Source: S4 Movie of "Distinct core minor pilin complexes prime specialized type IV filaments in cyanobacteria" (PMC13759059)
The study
The authors work with the unicellular cyanobacterium Synechocystis sp. PCC 6803, which carries type IV pili, thin surface filaments built mostly from the major pilin PilA1. They delete groups of genes for low-abundance minor pilins and test what this does to the pili and to pilus-dependent functions.

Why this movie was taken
It is one of seven example movies, one per strain (wild type and six mutants), used to look at pili on living cells. This strain is ΔpilA9-12, lacking the genes pilA9 through slr2019. Its PilA1 carries a T77C change so that the thiol-reactive dye Alexa Fluor 488 maleimide can label it (green). Chlorophyll autofluorescence, recorded separately, marks the cell bodies (apparently the red). Labelled cells were immobilised on 2% agar pads and imaged by confocal microscopy. Single panel; 0.5 frames per second for 10 s, played at 5x real time, so the file repeats images; clock printed at lower left. Scale bar 5 µm.

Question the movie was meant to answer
What do the labelled pili look like on cells of this mutant, and do they change over 10 s?

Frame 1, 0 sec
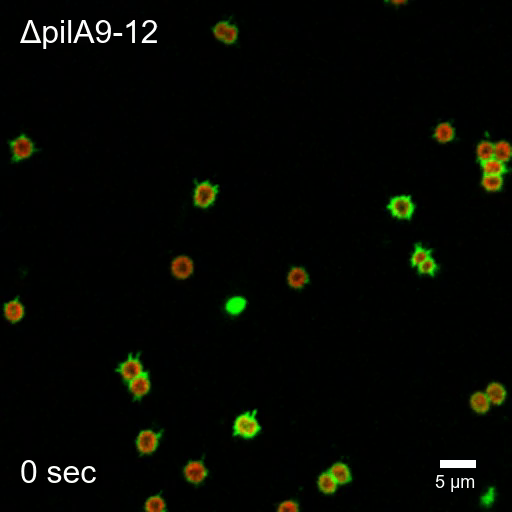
Each Synechocystis cell is a photosynthetic coccus whose type IV pilus machines span its envelope. In type IV systems generally, PilA1-type pilins wait in the inner membrane, an extension ATPase (PilB1 here) drives their assembly into a filament, and PilT-family motors return them to the membrane on retraction. Minor pilins can prime assembly or sit at the tip, tuning adhesion, motility or DNA uptake. Here pilA9 through slr2019 are missing, so the test is whether PilA1 filaments still form and whether they move within 10 s.

This mutant still puts PilA1 on its surface: many cells bear short, labelled projections, roughly 1 µm long, spread around the cell rather than at one pole. Pili are far thinner than the resolution limit, so each spike may be one filament or a bundle. The labelled rim could be short pili, unassembled pilin or other surface thiols. Piliation varies, and a few cells look almost bald in this optical section. Chlorophyll forms a peripheral ring, as expected for thylakoids around a central cytoplasm, and several cells sit in pairs, probably recent divisions. One cell filled with dye and lacking visible chlorophyll is probably dead and leaky. One frame cannot reveal extension or retraction.

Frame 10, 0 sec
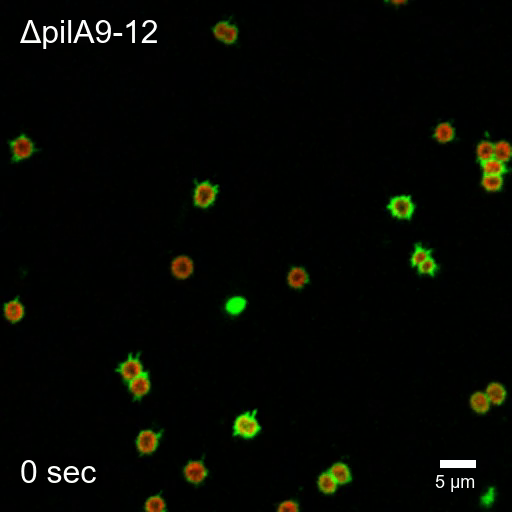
The cells have had no time to act: the clock still reads 0 sec and this is a repeat of the same exposure, so the unchanged PilA1 projections say nothing yet about whether pili extend or retract. The first real test comes when the clock advances.

The same moment does show how unevenly these genetically identical cells display PilA1. One touching pair carries a strongly labelled rim with several short spikes, while another pair has a thin, weakly labelled rim and no clear projections. Within each pair the two cells look alike, which would fit sisters sharing inherited envelope and pilus machines, though shared dye access or focal height could also explain it. Loss of pilA9 through slr2019 therefore does not block surface PilA1. Nor need it cause the unevenness, because wild-type cells in the companion movie also range from nearly bald to spikes of about 2 µm.

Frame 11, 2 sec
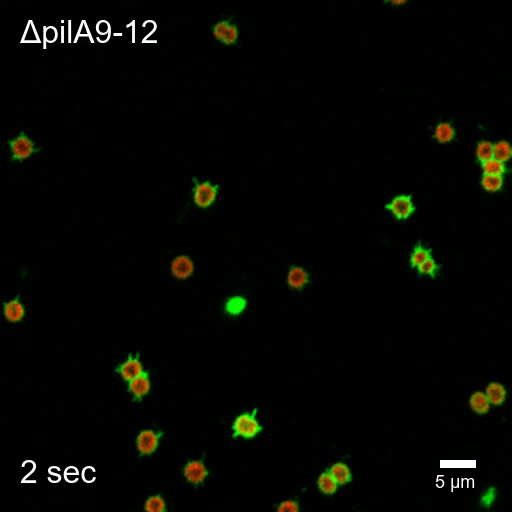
The pili now show their first small changes while the cells stay put, so any movement belongs to the filaments rather than to twitching or drift of the whole cell. On a strongly labelled single cell, one PilA1 projection becomes narrower and reaches roughly 0.3 µm farther out, and a spike on the opposite upper side sharpens. Another single cell's main spike lengthens by about 0.4 µm, from 0.8 to nearly 1.2 µm.

Pilin addition could do this, at about 0.1 to 0.2 µm/s. But a flexible pilus swinging into the thin optical section, or neighbouring filaments bundling, would look the same, and one interval cannot separate these. Most spikes on other cells keep their positions, and none is lost, though one shortens by about 0.2 µm.

A faint labelled speck near the four-cell cluster shifts by a little over 1 µm while the cells beside it stay still. It is probably a shed pilus fragment diffusing, or part of a loosely tethered filament, rather than a motor-driven pilus.

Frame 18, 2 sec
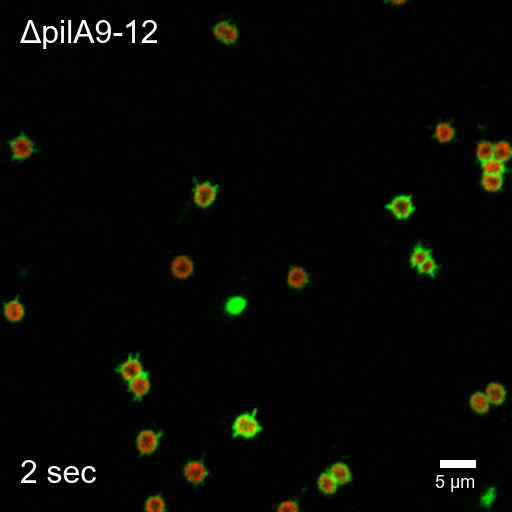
The pili have had no further time to move: the clock still reads 2 sec and this is a repeat of the same exposure, so the longer, narrower projections noted earlier are neither confirmed nor reversed.

The same moment does reveal a second form of labelled filament. A single cell that also carries several short, strong PilA1 spikes has a very faint, fairly straight thread running about 3 µm outward from its surface. It could be a single long pilus, with the brighter spikes being bundles of several filaments, though a pilus lying partly outside the optical section would also look dim. The faint label runs without a break from the cell's rim to the tip, so the thread is probably attached. If so, loss of pilA9 through slr2019 does not limit every PilA1 filament to about 1 µm. A shed pilus lying against the cell remains possible.

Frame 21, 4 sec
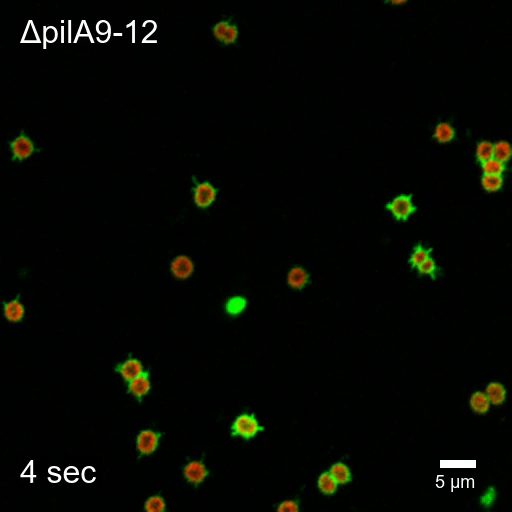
PilA1 projections now shorten, disappear and lengthen within the same 2 s, the clearest evidence so far that the filaments are mobile without pilA9 through slr2019. On the most heavily labelled cell, a spike of about 1 µm shrinks to a stub of roughly 0.25 µm beside its old base. In a touching pair whose upper cell also bears a broad side tuft, that cell goes from two neighbouring top spikes to one. The survivor stays close to its old position, which fits loss of one spike better than merging.

The stub looks like a pilus caught part-way through retraction at about 0.4 µm/s. That is slower than the 1 to 1.6 µm/s at which retracting pili move Neisseria (PMC4449605). Tilting out of the optical section would look much the same.

Other pili extend: the same heavily labelled cell's side spike grows by about 0.3 µm, and a spike on a nearby single cell also gains about 0.3 µm. The faint long thread dims and breaks near the cell but remains. The free speck moves nearly 2 µm, consistent with diffusion.

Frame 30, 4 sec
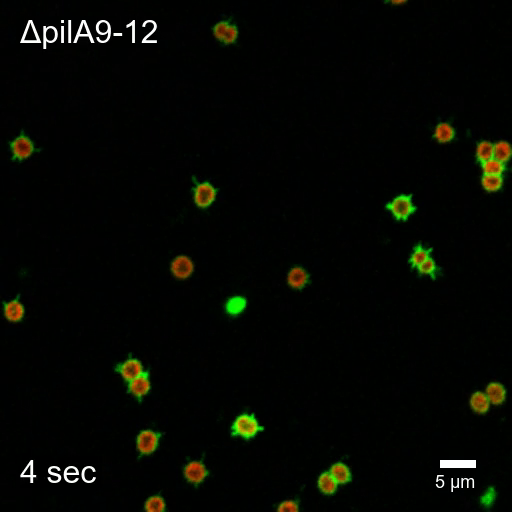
The pili have had no further time to move: the clock still reads 4 sec and the same exposure is repeated, so the shortened and lost spikes are neither confirmed as retracting nor seen to return. If they swung out of focus, some could reappear at the next time point; after retraction, the same site would more likely stay bare until a new pilus is built.

The same moment suggests that the projections are not all equivalent. The most heavily labelled single cell carries thick, bright spikes with broad bases, while a weakly labelled cell near the four-cell cluster has only thin, dim ones. The thick spikes are probably several PilA1 filaments lying together, and the dim ones fewer filaments or single pili, though labelling density and focal height also affect brightness. If so, one pilus retracting from a bundle might only dim or thin a spike, so spike counts could miss some activity.

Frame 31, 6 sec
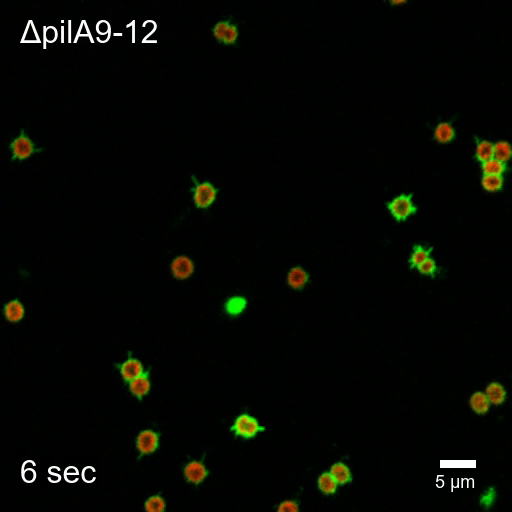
Pili keep lengthening on some cells while they shorten on others, and the cell bodies stay still. A single cell at the field edge has its upper spike cut from about 0.9 to 0.35 µm, leaving a nub, and a second projection shrinks with it. The most heavily labelled cell's stub is now gone, at the same base where the spike had stood, while its side spike reaches about 0.8 µm. In the tufted pair, the upper cell's top spike lengthens by about 0.3 µm and its side tuft narrows, and the lower cell shows a longer upper projection.

Shortening at nearly 0.3 µm/s and growth at 0.1 to 0.2 µm/s would fit retraction and extension, and a spike that goes from full length to stub to nothing fits stepwise retraction especially well. Flexible filaments tilting through the optical section remain an alternative. The thinning tuft could be a bundle splaying or losing a filament.

A spike of about 1 µm appears on the four-cell cluster just as the free speck beside it is no longer seen, so the fragment may be touching that cell. Motor-driven cycling is unproven.

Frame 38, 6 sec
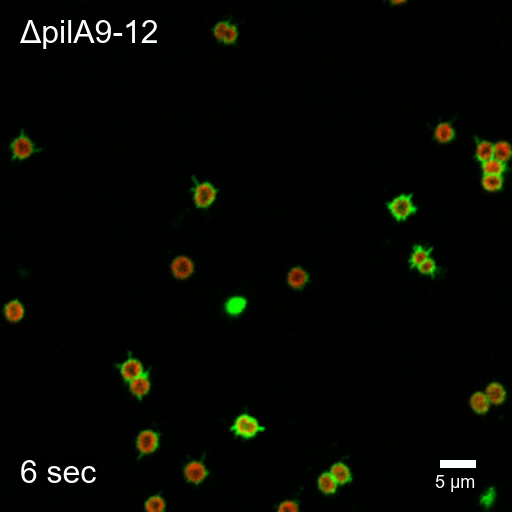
The pili have had no further time to act: the clock still reads 6 sec and the same exposure is repeated, so the lengthened and shortened PilA1 projections are neither confirmed nor reversed.

The same moment does bear on the faint long thread. A very dim, slightly diffuse streak reaching about 4 µm out lies beside the same single cell, which also carries a spike of well over 1 µm on its other side. The streak lies in the same direction from the cell as before and its label again reaches close to the rim, so the break seen at 4 sec was probably part of a flexible filament dipping out of the optical section rather than a retraction. It now points more nearly straight out from the cell than it did at first, so it has swung. An attached pilus is therefore likely, though a shed one resting against the cell cannot be excluded. That example favours caution about the short spikes too, since loss from view need not mean that PilT-type motors have pulled the pilin back into the membrane.

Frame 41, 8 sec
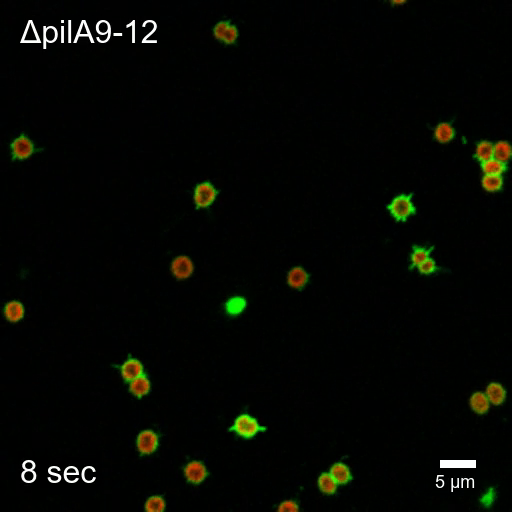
Pili are lost on several cells while others grow, so each site seems to behave independently. The thread-bearing cell loses its spike of about 1.4 µm. Of two neighbouring single cells, one loses a thin spike and the other's shortens by nearly half, from about 1 to 0.6 µm. The tufted pair's lower cell loses most of its upper projection. PilT-driven retraction at 0.2 to 0.6 µm/s could do this, and the field-edge cell, whose spike had shrunk to a nub, now has a smooth rim there, as stepwise shortening would predict. Swinging out of focus remains possible.

Meanwhile both side spikes of the most heavily labelled cell lengthen by about 0.2 µm, the tufted cell's side filament becomes thinner and reaches about 0.3 µm farther, and two spikes on the strongly labelled pair extend by 0.3 to 0.4 µm. The thread-bearing cell also raises a short new spike of about 0.5 µm. Growth beside loss argues against bleaching.

The cluster's new spike has gone as a free speck reappears beside it. The apparent gain at 6 sec was therefore probably that fragment touching the cell, not pilus extension.

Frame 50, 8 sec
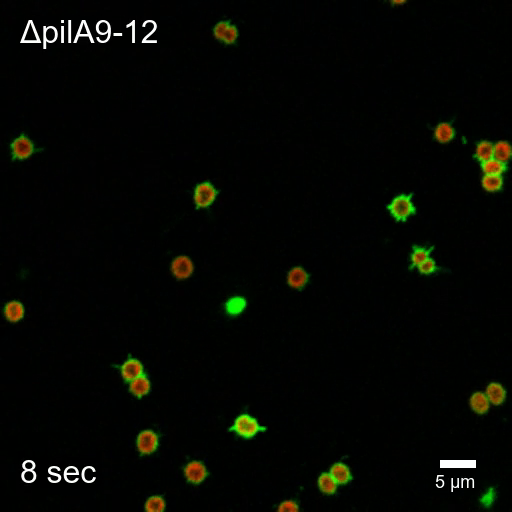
The pili have had no further time to act: the clock still reads 8 sec and the same exposure is repeated, so the lost spikes are neither confirmed as retracted nor seen to return.

The same moment does show that touching cells need not display PilA1 alike. In the tufted pair, the upper cell carries a thin side filament and a short top spike, while its neighbour has only a small nub. This weakens my earlier suggestion that sisters share a piliation level through inheritance. If these are sisters, each cell's visible pili probably depend more on recent extension, retraction or shedding, or on which filaments lie in the optical section.

The long thread persists beyond its cell but is dimmer, with a gap of about 1.5 µm at its inner end. It points back toward the short new spike, so its base may simply be out of focus, though a shed pilus would also fit. A second faint filament, reaching about 2 µm, now stands beside it on the same cell, supporting the idea that dim long pili and bright short bundles coexist here.

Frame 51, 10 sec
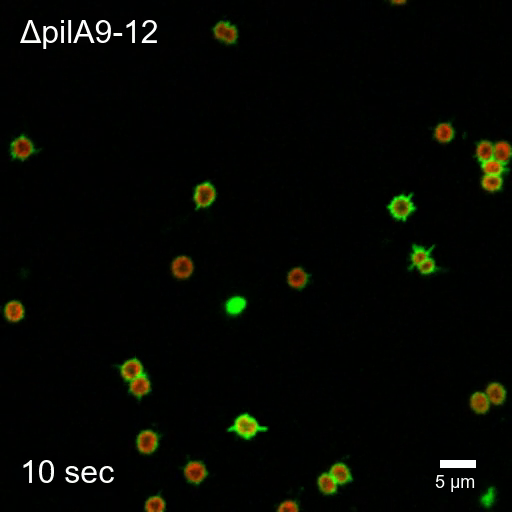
The pili keep remodelling in the final 2 s, mostly through small changes, while the cells stay in place. In the tufted pair, the upper cell's top spike thins and shortens by roughly 0.3 to 0.5 µm, and its side filament fades. The single cell nearby shortens its remaining spike from about 0.6 to 0.25 µm, continuing the decline of the previous interval, and the thread-bearing cell loses a small side spike. Such stepwise shortening fits slow retraction, or filaments leaving a bundle, but tilt out of the optical section could also produce it.

Other pili extend: the two opposite side spikes of the most heavily labelled cell each gain another 0.15 to 0.2 µm, reaching about 1.2 and 0.9 µm, and one spike of the strongly labelled pair also lengthens slightly. The faint long thread remains, still without a visible link to its cell.

Over 10 s, then, ΔpilA9-12 cells still display PilA1 pili that change. Deleting these minor pilins does not abolish assembly or mobility, but 2 s sampling in one plane cannot prove PilT-driven retraction, and one field cannot measure a quantitative defect.

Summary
Synechocystis builds type IV pili from PilA1 held in the inner membrane. PilB1 is needed for assembly, and loss of the retraction motor PilT1 causes hyperpiliation (PMC12288463). In type IV systems generally, minor pilins help start filaments, cap their tips and set their adhesion.

At 0 sec, ΔpilA9-12 cells already display labelled PilA1 around much of their surface, mostly as short spikes of up to about 1 µm, though some cells look nearly bald. The spikes then change continually and independently. On the most heavily labelled cell, an upper spike of 1 µm shrinks to a stub at 4 sec and is gone at 6 sec, while a side spike grows steadily from about 0.25 to 1.2 µm over 10 s. A cell at the field edge lengthens its spike to 0.9 µm by 4 sec, then shortens it to a nub at 6 sec and none at 8 sec. Another cell's spike grows to about 1 µm by 6 sec and shrinks to 0.25 µm by 10 sec. A 1.4 µm spike vanishes between 6 and 8 sec. Cell bodies stay put, so the changes belong to the filaments. Extension and retraction would explain them, but so would swinging through focus, bundling or shedding.

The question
The movie answers this largely. The labelled pili of this mutant are short, variable in number and spread around the cell, with a few faint threads of about 3 to 4 µm. They change within 10 s, by both growth and loss, at roughly 0.1 to 0.2 µm/s for growth and from 0.1 to at least 0.6 µm/s for loss. Several intermediate lengths are caught. So pilA9 through slr2019 are not required for pilus display or movement. Motor-driven retraction is not proven, because one plane cannot exclude tilting.

The wild-type movie also shows short, changing spikes, but adds threads of 5 µm or more and many labelled filaments lying free between cells. Such free label is scarce here. This could mean fewer long or shed pili in the mutant, but one field per strain, with possibly different labelling and washing, cannot establish it.

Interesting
1. Three spikes on different cells lengthen first and then shorten or vanish within 10 s. That is what an extension and retraction cycle would look like, and field-wide bleaching of only about 6% cannot explain it. I am fairly sure of the lengths, less sure of the cause. Fast volumetric imaging, with a ΔpilT1 strain, would separate cycling from tilting.

2. On the most heavily labelled cell, two opposite side spikes lengthen, by about 0.9 and 0.5 µm over 10 s, while its upper spike is lost. A limited pilin pool shared between machines could link these events; independent machines or bundling filaments could also give this. This is a guess from one cell. Tracking many cells for anticorrelated spike lengths would test it.

3. These genes are reported to matter for surface motility and for flocculation (PMC12288463, PMC6755745), yet pili here still form and change. The defect may therefore lie in adhesion rather than in assembly. Immobility in this movie is no evidence, since wild-type cells on the pads are equally still over 10 s. Tracking unpinned cells, or testing whether pili pull on beads, would test this.

